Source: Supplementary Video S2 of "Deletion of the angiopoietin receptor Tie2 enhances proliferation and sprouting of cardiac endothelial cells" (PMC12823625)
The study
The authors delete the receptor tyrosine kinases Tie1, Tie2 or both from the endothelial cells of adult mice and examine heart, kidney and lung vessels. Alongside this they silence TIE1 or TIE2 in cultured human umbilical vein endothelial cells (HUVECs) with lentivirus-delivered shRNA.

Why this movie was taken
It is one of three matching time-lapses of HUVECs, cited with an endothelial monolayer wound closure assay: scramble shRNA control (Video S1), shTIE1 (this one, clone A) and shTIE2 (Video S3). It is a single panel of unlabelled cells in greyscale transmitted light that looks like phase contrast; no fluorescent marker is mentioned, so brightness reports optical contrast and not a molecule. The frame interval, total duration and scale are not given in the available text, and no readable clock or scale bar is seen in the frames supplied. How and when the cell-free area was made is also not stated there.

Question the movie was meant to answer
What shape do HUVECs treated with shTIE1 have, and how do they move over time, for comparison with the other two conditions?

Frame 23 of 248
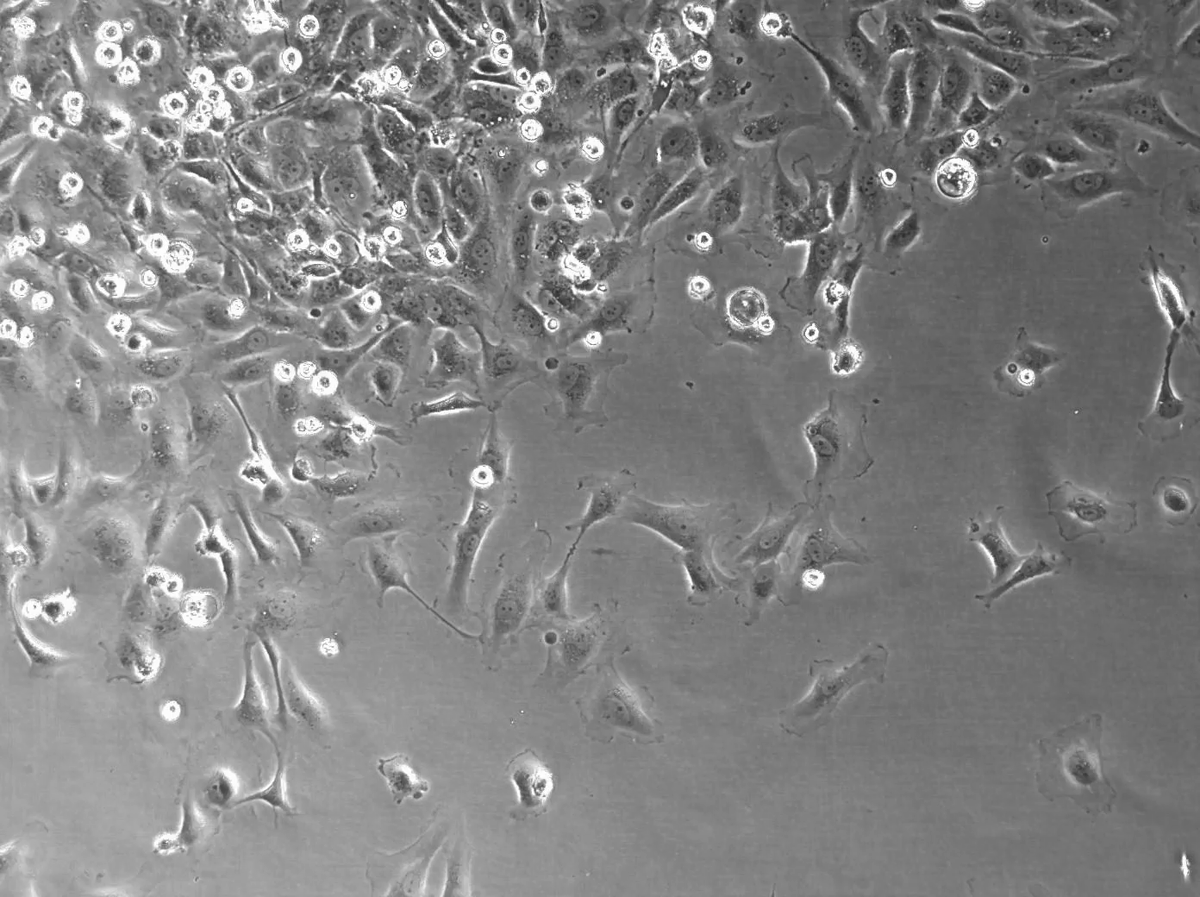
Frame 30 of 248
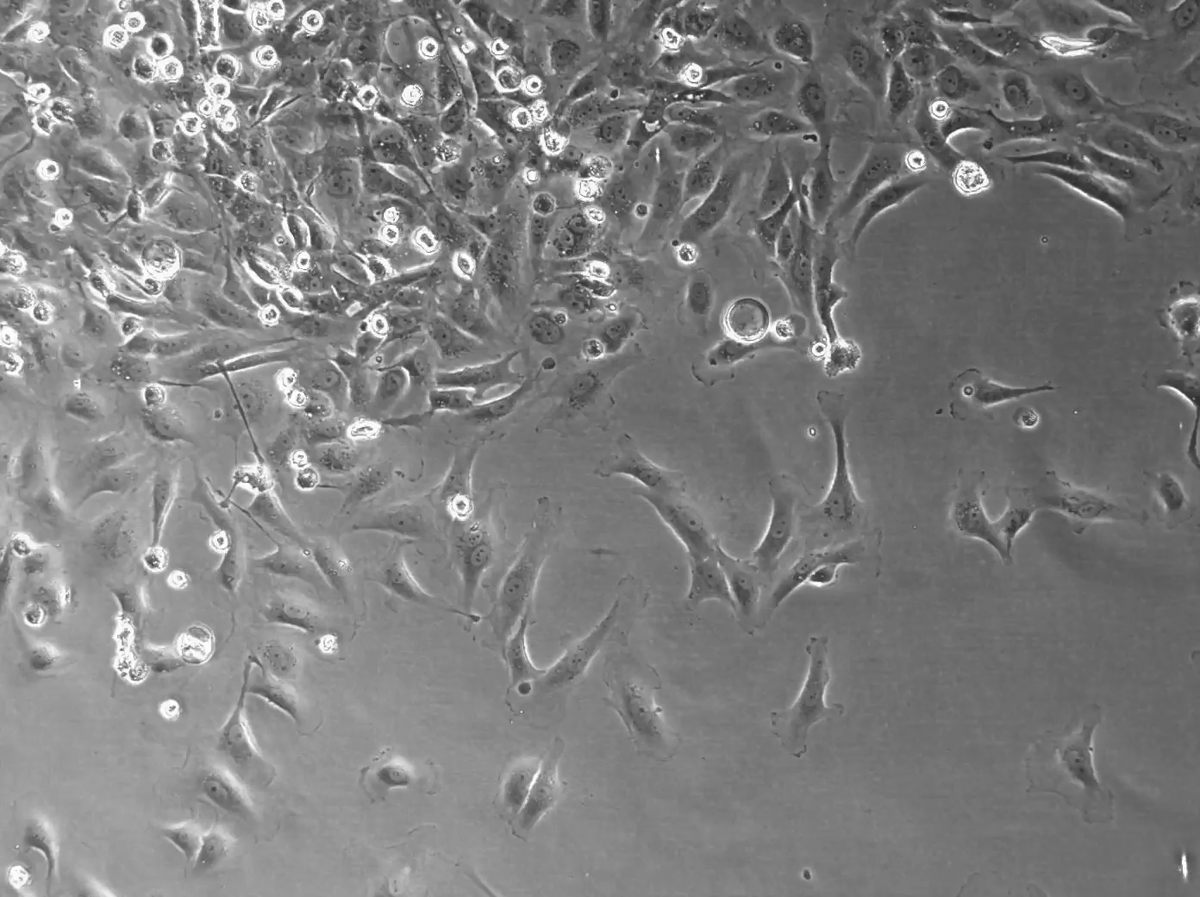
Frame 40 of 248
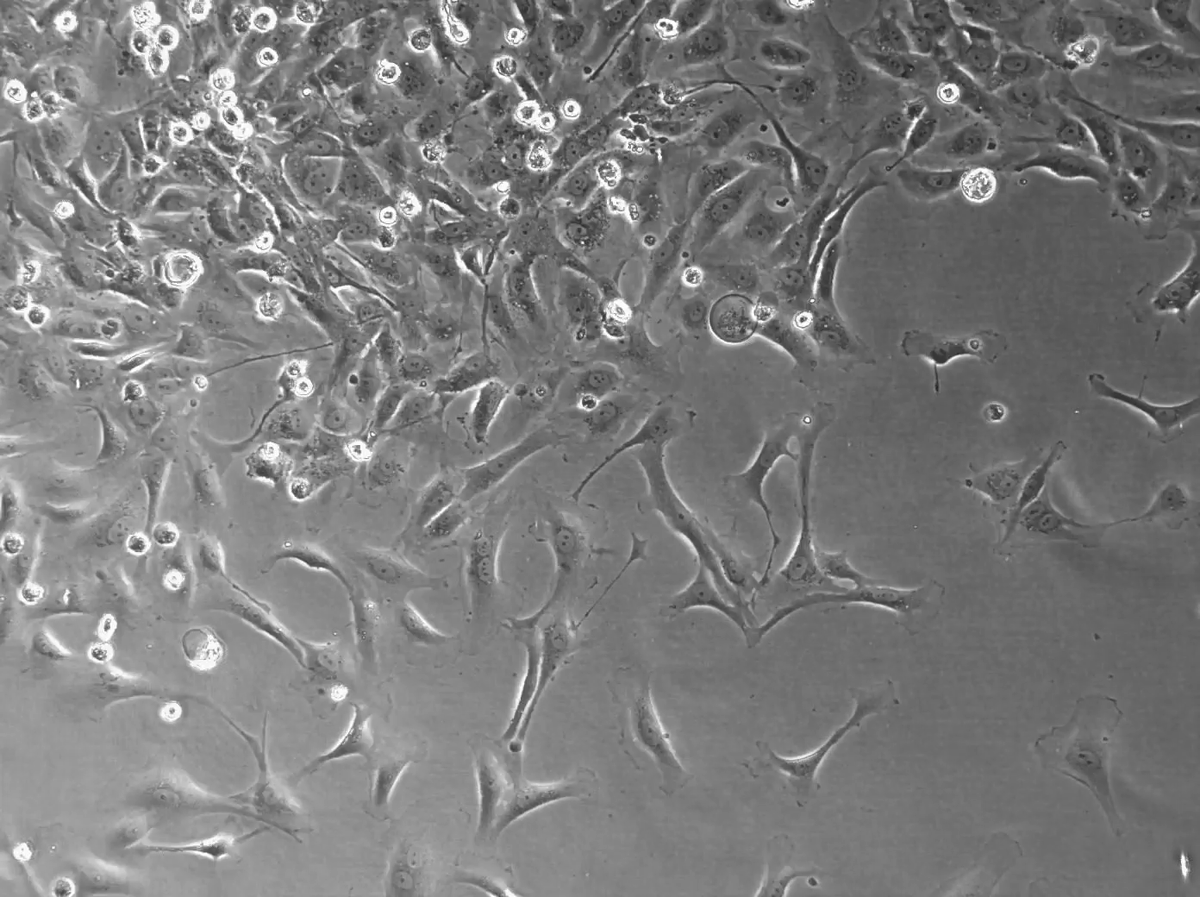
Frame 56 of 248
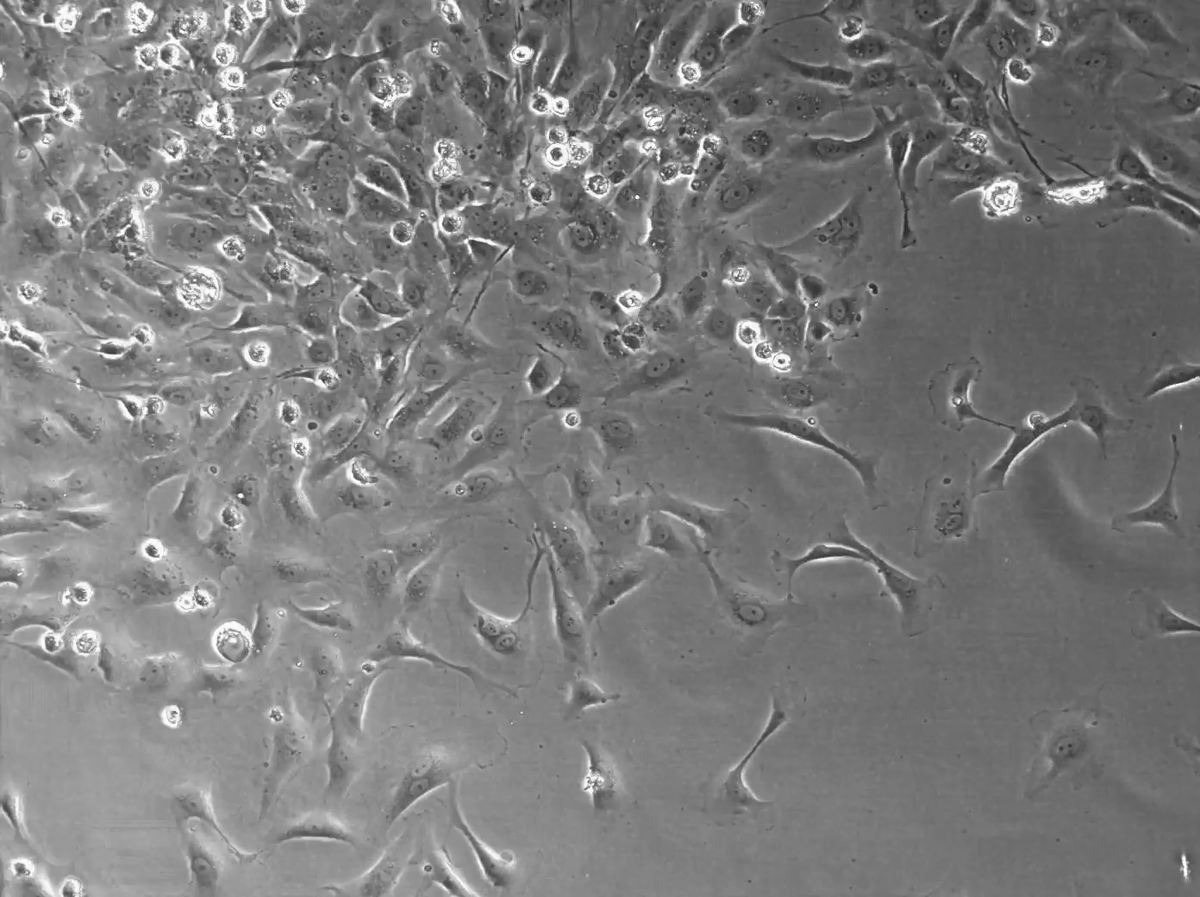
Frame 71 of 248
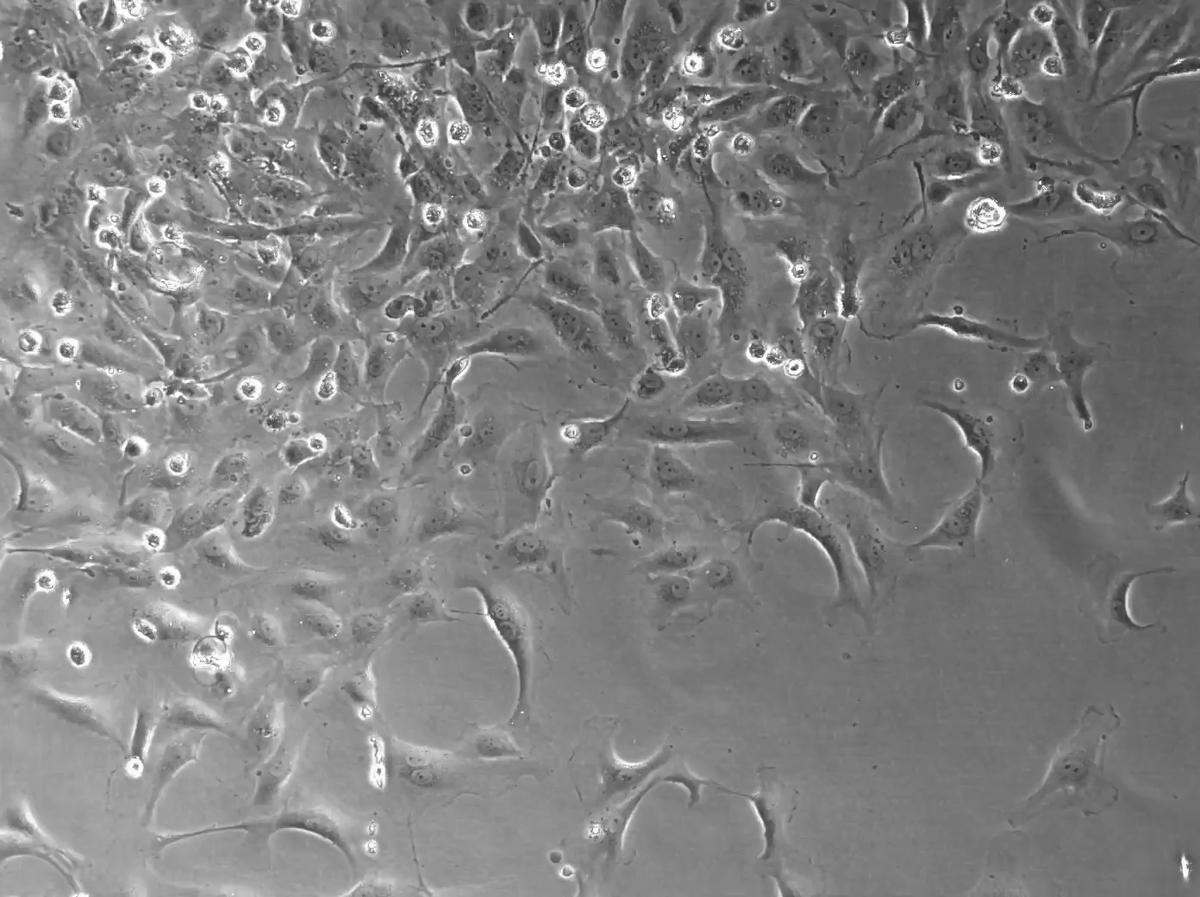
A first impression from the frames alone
Oversized spheres fade into transparent, thin-rimmed balloons. Seen: at each site a round body clearly larger than the ordinary unspread cells is at first bright and granular. It then becomes a nearly clear disc with a thin circular rim, and is no longer seen by about frame 92 (patch) or 56 (open-facing side). The patch body stays almost in place while neighbours rearrange, and slender cells bow around it late on. The notes describe rounding, respreading and clumping, but not this swelling-and-fading fate. Known: loss of phase brightness with swelling fits oncosis or secondary necrosis. A cell inside a large vacuole (entosis) or a giant vacuole can also look like a ring. Inference: some shTIE1 cells may die by swelling rather than by apoptotic fragmentation, or may be engulfed. One field cannot link this to TIE1 loss.

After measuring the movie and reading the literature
Swollen cells collapse suddenly instead of fading
In one movie of freshly replated, TIE1-silenced vessel-lining cells, 2 of 4 oversized round cells became clear balloons about twice the normal width, and both then gave way within one 15-minute interval to a small bright round cell that later turned to debris.

The movie cannot settle cause: there are no dyes, one field per condition, and 15 min between images. What follows rests on two complete events.

After trypsinising and replating, most HUVECs here spread within hours, but many stay round. Four oversized round cells were noticed. Two of the four became clear balloons; a third stayed partly bright and vacuolated, and the fourth was not followed. The first reader saw the balloons correctly but got the ending wrong.

At the open-facing site, an ordinary-looking round cell of about 26 px shows an internal pocket around frame 11. By frames 38-54 it is about 48-54 px wide, twice the median round cell in this field (23 px, n=75). Its interior matches the background (117.5 against 118.0), with granular material on one side under a thin rim. The left site fluctuates in size and brightness, turns foamy, then becomes a clear disc of about 52 px.

Neither balloon fades away. Each vanishes between two successive real images, frames 54-55 and 87-88. In 2 of 2 a compact, refractile round body occupies the spot, lasts 1.5-2.5 h, then becomes granular debris.

The best reading is a fluid-filled vacuole or blister that inflates an unattached cell, then bursts or empties, followed by breakdown. Plain oncosis explains the swelling but not the return to a bright compact body. Entosis is unlikely because no outlined inner cell is seen in A. Replacement by another round cell within one interval is not excluded. That the remnant is the same cell, that the space is a vacuole and that the debris means death are all inferred.

No balloon was detected in 2 of 2 other movies, sampled every fifth frame. The absence is weak: the detector caught site A in 6 of 6 sampled frames but site B in only 1 of 4, and looser settings gave similar counts of false circles in the three movies. The main field also began with far more piled, unattached cells. Nothing here supports a TIE1 effect.

The source passages read, Fig. 1 and the supplementary text do not report these bodies; Fig. S4 was known only from its legend. The nearest opened paper describes giant single vacuoles in detached epithelial cells with disrupted actin; another describes swelling and rupture in lytic death. What remains is one modest detail, seen twice: abrupt collapse to a refractile remnant.

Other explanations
1) Oncosis or secondary necrosis with fading: for, swelling and clearing, and later debris; against, in 2 of 2 a refractile body rather than a ghost follows. About 0.15 as the whole account.
2) Another round cell replaces a balloon that burst or floated off within 15 min: for, unattached cells nearby, and no image of the transition; against, it would have to happen at both sites, and the body appears at or within about 20 px of the balloon. About 0.15; not excluded.
3) Entosis or engulfment: for, a ring could be a vacuole around a cell; against, no outlined inner cell is seen in A and it grows from one round cell. About 0.05. Late debris touching a neighbour could be ordinary clearance.
4) Air bubble or out-of-focus floater: against, in-focus thin rim, granules inside, growth over hours. Below 0.03.
5) Round gaps ringed by curved cells: caused false circle hits in all three movies, but A and B have their own rim.
6) TIE1-specific effect: 1 of 3 movies shows it, with one field per condition and a density confound. About 0.1.

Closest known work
Nearest opened paper: PMC11542918. Matrix-detached MCF-10A and other secretory-type cells with disrupted actin form one giant vacuole by fusion of smaller ones; it aids survival and breaks up gradually after re-adhesion. Same: round unattached cells; in B, a foamy stage before one clear sphere. Differs: no actin drug here, that paper reports cell types from other tissues did not do it, and our 2 balloons ended abruptly with later breakdown.
PMC6994697 (opened): label-free imaging of lytic death with large blebs, swelling and rupture. Same swelling; a refractile body re-forming was not in the passages read.
Abstracts only: PMC3118192 methuosis; PMC9944300 giant vacuoles in Schlemm's canal endothelium; PMC5216131 and PMC10657445 secondary necrosis and swelling-triggered rupture.
Left as new: only the abrupt balloon-to-refractile-body step in HUVECs, n=2, one field.

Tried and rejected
A circle tracker lost the rim on bright concentric halos and on most of site B; only its visually correct fits are used. A parallel detector run returned no detections. A gradient-coverage detector saturated on texture. The edge-vote detector finds A reliably but B in only 1 of 4 clear-stage samples, and also hits nuclei, spread cells and gaps. At lower stringency (>=36 px, score >=0.95) it gave 55 events in main, 31 in scramble and 50 in shTIE2, so raw counts do not separate the movies; the 32 top crops per movie (31 in scramble) showed no balloon in either other movie. A large bright round body in scramble at f90 proved to be a normal division. Thresholded 35-37 px sizes after A's collapse are merged with touching cells.

